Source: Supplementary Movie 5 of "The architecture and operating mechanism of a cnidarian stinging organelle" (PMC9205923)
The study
The authors use live and super-resolution imaging, electron microscopy and gene knockdown in the sea anemone Nematostella vectensis to study how nematocysts work. A nematocyst is a capsule inside a stinging cell; it holds a thread made of a short, fibrous shaft joined to a long, thin tubule carrying barbs. Firing the thread is called discharge; turning it inside out is called eversion.

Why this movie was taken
It is one of the live recordings of discharge, here of a long basitrichous isorhiza, one of the nematocyst types of this species. Living polyps had earlier been soaked in the fluorescent dye TRITC, which is built into the nematocyst thread as it matures (shown in grey). Polyps were held under glass and discharge was triggered by adding acetic acid to the seawater. Single-channel spinning-disc confocal, 100x objective. The arrow marks the capsule, embedded in the tissue. Six frames, printed clock 0 to 25 ms (about 5 ms apart). Scale bar 5 µm.

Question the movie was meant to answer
How do the position, shape and extent of the labelled thread change from frame to frame when a nematocyst is fired?

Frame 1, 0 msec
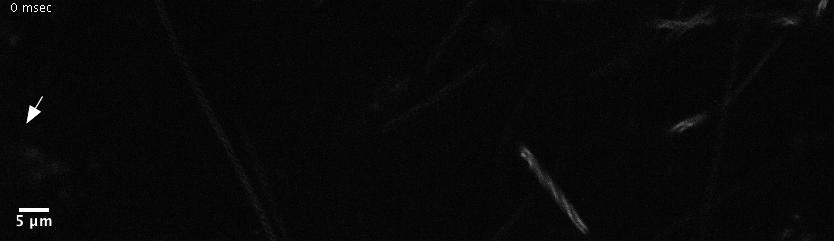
The arrowed nematocyst is still undischarged, or at least has put no visible thread into the water. Only a weak, diffuse TRITC haze lies near the arrow, probably the capsule's tissue or out-of-focus labelled thread, and the space beside it is empty.

A nematocyst is a Golgi-derived capsule made by a stinging cell, with a tough, collagen-rich wall. From work on other cnidarians, its matrix is loaded with poly-γ-glutamate and cations that generate very high osmotic pressure, with elastic energy stored in the stretched wall. When the capsule's apical seal opens, the compact shaft is expelled first. The shaft and then the long tubule turn inside out, exposing barbs and opening a channel for venom. Here acetic acid bypasses the cell's normal sensory triggering, so the movie tests the thread's mechanics rather than prey recognition. Because TRITC is built into the thread, its signal reports where the thread is, not pressure or venom flow.

Neighbouring nematocysts have probably fired already: long, faint, straight strands more than 40 µm long look like spent tubules. The brighter rods, one nearly 20 µm long with twisted strands inside, are probably shafts, though this frame cannot show whether they are everted.

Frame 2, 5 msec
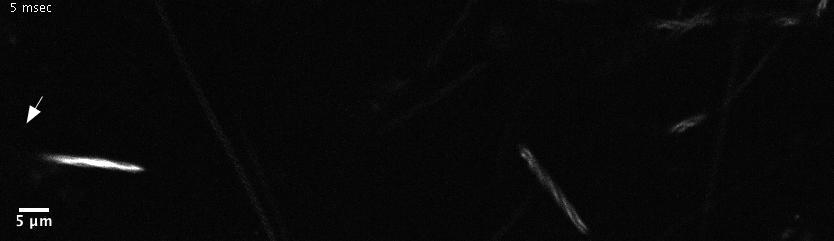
The arrowed nematocyst has fired: within one 5 ms interval it has driven about 16-17 µm of its shaft into view as a straight, pointed rod. That is an average of at least about 3.3 mm/s; the real burst could be much faster, because its start and intermediate steps fall between frames. Stored capsule pressure and wall tension probably supply the force.

The rod is intensely TRITC-labelled, brighter than the neighbours' rods and without their resolved strands, so the shaft filaments are probably still tightly packed. The front third is distinctly narrower than the rest, about 1.0 against 1.3 µm. That may be the natural point of a compact shaft, which would suit penetration though no target is hit here, or the rear part may already have begun to evert. The signal is too strong to show internal structure, and more of the shaft may still be inside the capsule.

No thin tubule extends beyond the tip, so tubule eversion has not visibly begun. The haze patch just behind the shaft's base has lost about two-thirds of its signal while a patch beside it is unchanged, as expected if out-of-focus labelled thread is leaving this capsule. The steady neighbouring patch and rods argue against a focus shift.

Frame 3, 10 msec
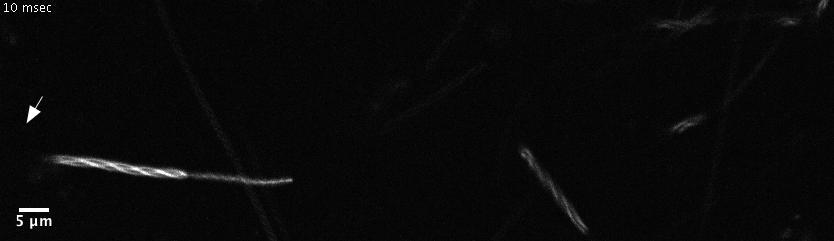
The shaft has probably finished turning inside out, and the tubule is now emerging through it. The dense rod has become a somewhat wider cylinder about 22 µm long, with TRITC-labelled strands winding helically around a dimmer core. That fits packed filaments unwinding into the wall of a hollow tube, and supports reading the neighbours' twisted rods as everted shafts. The shaft region also carries more total label than before, so part of its extra length probably came from shaft still leaving the capsule rather than from filaments lengthening, although the earlier rod was partly saturated.

A much thinner tubule now extends about 17-18 µm from the shaft's tip, so the leading end has advanced roughly 25 µm, averaging about 5 mm/s. Eversion was therefore still fast after the first burst. The two steps cannot be ordered within this interval, but a tubule emerging from the shaft's far end suggests that the shaft opens first and serves as its conduit. In slower discharges recorded in the same study, the shaft nears full length at least one 5 ms frame before a tubule appears, which supports that order.

The tubule probably everts at its tip, with uneverted tubule fed through its lumen. Such a double layer could explain why it is brighter than the spent strands nearby, though focus could contribute.

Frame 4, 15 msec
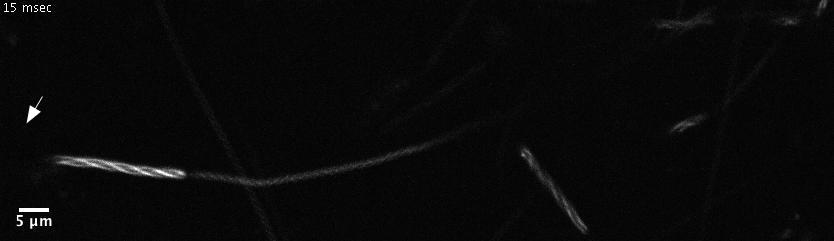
The tubule is now everting rapidly through a shaft that has stopped changing shape. It reaches about 55-60 µm beyond the shaft, roughly 40 µm further than before, so its front averaged about 8 mm/s. Its far end fades gradually, probably as it leaves the focal plane, so true length and speed could be greater, and the stored force was evidently not spent early in this interval.

The shaft keeps its length and helical strands, which supports eversion having finished by 10 ms and the shaft now serving as an open conduit. It has lost about a tenth of its TRITC signal, as expected if thread has passed out through it. The tubule laid down earlier stays almost on its previous path while new length appears beyond it. That favours eversion at the tip over the whole tube being pushed forward, and would let it advance without its outer wall sliding against prey tissue.

The stretch laid down by 10 ms has lost about half its TRITC signal and looks slightly wider, while neighbouring spent threads are unchanged, so neither general bleaching nor a focal shift of the whole field explains it. More probably, most of the uneverted tubule has already run forward out of its lumen. The trailing end of a tube everting at its tip must travel at twice the front's speed, so it could clear the base well before eversion ends. Local movement out of focus remains possible.

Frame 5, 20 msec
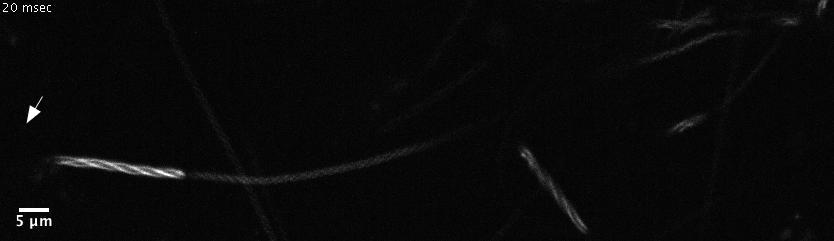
The tubule has advanced again at high speed, to nearly its full expected length. A new TRITC-labelled stretch lies ahead of the previously visible end, carrying the tubule roughly 95 µm beyond the shaft. An unlabelled gap separates the two lengths, but their common course, and a faint trail leading back from the new stretch, make them probably one tubule passing out of focus; a second discharge cannot be fully excluded. Because the true front at 15 ms may have been hidden, the safer estimate is about 8 mm/s averaged over the last 10 ms, with no resolved slowing. Isolated Nematostella basitrichs have discharged threads of 90-110 µm including a spiny base of 20-25 µm (PMC3145756). At about 115 µm with its shaft, this thread is therefore probably near the end of its reserve.

The shaft again keeps its length and helical strands, as expected of a finished conduit. The tubule near it holds its path, smoothing its bend by less than half a micrometre, again favouring eversion at the tip. This proximal tubule has dimmed by another tenth to a quarter and now has a flatter signal across its width, as expected if little uneverted tubule remains inside. The newest stretch stands out against the faded middle, but carries no more label than the proximal tubule; its signal is more centrally peaked. It may still hold an inner layer while lying partly out of focus.

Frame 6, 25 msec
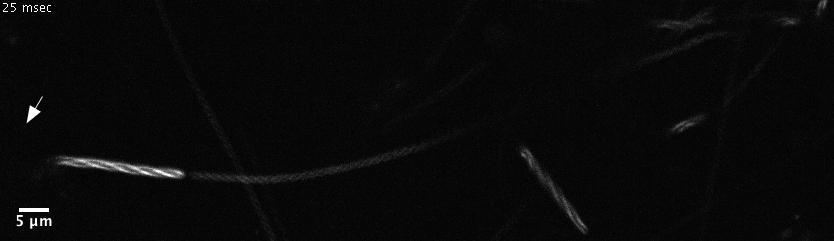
Visible advance has stopped, and the nematocyst has probably reached or nearly reached the end of eversion. The distal stretch still ends about 95 µm beyond the shaft, with no clear new TRITC-labelled length ahead of it. At its earlier speed, the front could have added about 40 µm, so it has either slowed or stopped, or everted out of focus or past the nearby field edge. A thread already near the length published for this species' basitrichs favours stopping.

The tubule holds its path. The distal stretch has lost about a third of its signal, while the proximal tubule, the shaft and the neighbouring spent threads hardly changed, so general bleaching or a focal shift of the whole field is unlikely. This fits the last uneverted tubule leaving that stretch as a single outer wall; if so, its tip may have gone slightly further out of focus. In the study's recording of an arrested tubule, labelled inner tubule likewise moves forward inside the everted part and leaves a dimmer wall behind. A local tilt of the tubule out of focus could still contribute.

The shaft has kept its length and open helical winding since 10 ms, supporting a stable conduit, with any small strand shifts within frame-to-frame variation. The movie thus shows fast shaft ejection, shaft opening, then tubule extension, but not a confirmed end of discharge.

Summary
A nematocyst is a single-use, pressurised capsule that fires its thread in stages. At 0 ms the arrowed capsule shows no discharged thread. By 5 ms it has driven out a dense, pointed shaft, 16–17 µm of it visible, averaging at least about 3.3 mm/s. By 10 ms the shaft is a somewhat wider cylinder of about 22 µm with open helical strands, probably fully everted, and a thin tubule extends about 17–18 µm from its tip. The tubule reaches about 55–60 µm beyond the shaft at 15 ms and probably about 95 µm at 20 ms, where part of it appears to be out of focus. No clear advance is visible at 25 ms. With its shaft, the thread is then about 115 µm long, close to the 90–110 µm published for discharged Nematostella basitrichs (PMC3145756), so eversion is probably complete or nearly so. From 10 ms the shaft hardly changes in shape, as expected of a conduit for the tubule. Osmotic pressure and wall tension, known from other cnidarians, probably supply the drive. A compact shaft would suit puncture and the tubule venom delivery, but no target is penetrated here.

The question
The movie answers the question partly: clearly for the order of external stages, less so for eversion and final extent. The 0 and 5 ms frames show the shaft leaving the capsule as a compact rod. The 10 ms frame shows it longer, wider and helically open, with the tubule already emerging. The 15 and 20 ms frames show the tubule lengthening ahead of a stationary shaft, while its earlier-laid part nearly keeps its path. Inversion itself is inferred, because the inner and outer layers are not resolved. Shaft opening and tubule emergence fall within one interval here, though slower discharges in the same study show the shaft near full length before the tubule appears. The 25 ms frame cannot confirm the end, since the front may be out of focus or field.

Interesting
First, the visible shaft lengthens by about a third while its strands open between 5 and 10 ms. The filaments may store elastic energy that helps eversion. The opening is clear, but some of the length was probably shaft still emerging, since total label also rose, and the energy role is a guess; faster imaging, and shafts with perturbed filament proteins, could test it.

Second, the tubule front shows no resolved slowing up to 20 ms, averaging about 8 mm/s over the last 10 ms, although capsule pressure should fall as it empties, and then no advance is seen by 25 ms. Drive may be sustained by continued matrix swelling, or resistance may drop as less uneverted tubule remains, with an abrupt stop when the tubule runs out. Confidence is low because the front leaves focus; volumetric high-speed imaging at varied external osmolarity would help.

Third, the tubule dims in order along its length: the proximal part loses about half its signal between 10 and 15 ms, the distal stretch about a third between 20 and 25 ms. Neighbouring spent threads stay constant, so general bleaching and whole-field focus shifts are unlikely. Uneverted tubule is probably leaving the lumen, its trailing end moving faster than the front. Confidence is moderate, because a local change in depth could contribute; labelling the two layers separately, or electron microscopy of discharges arrested midway, could decide.

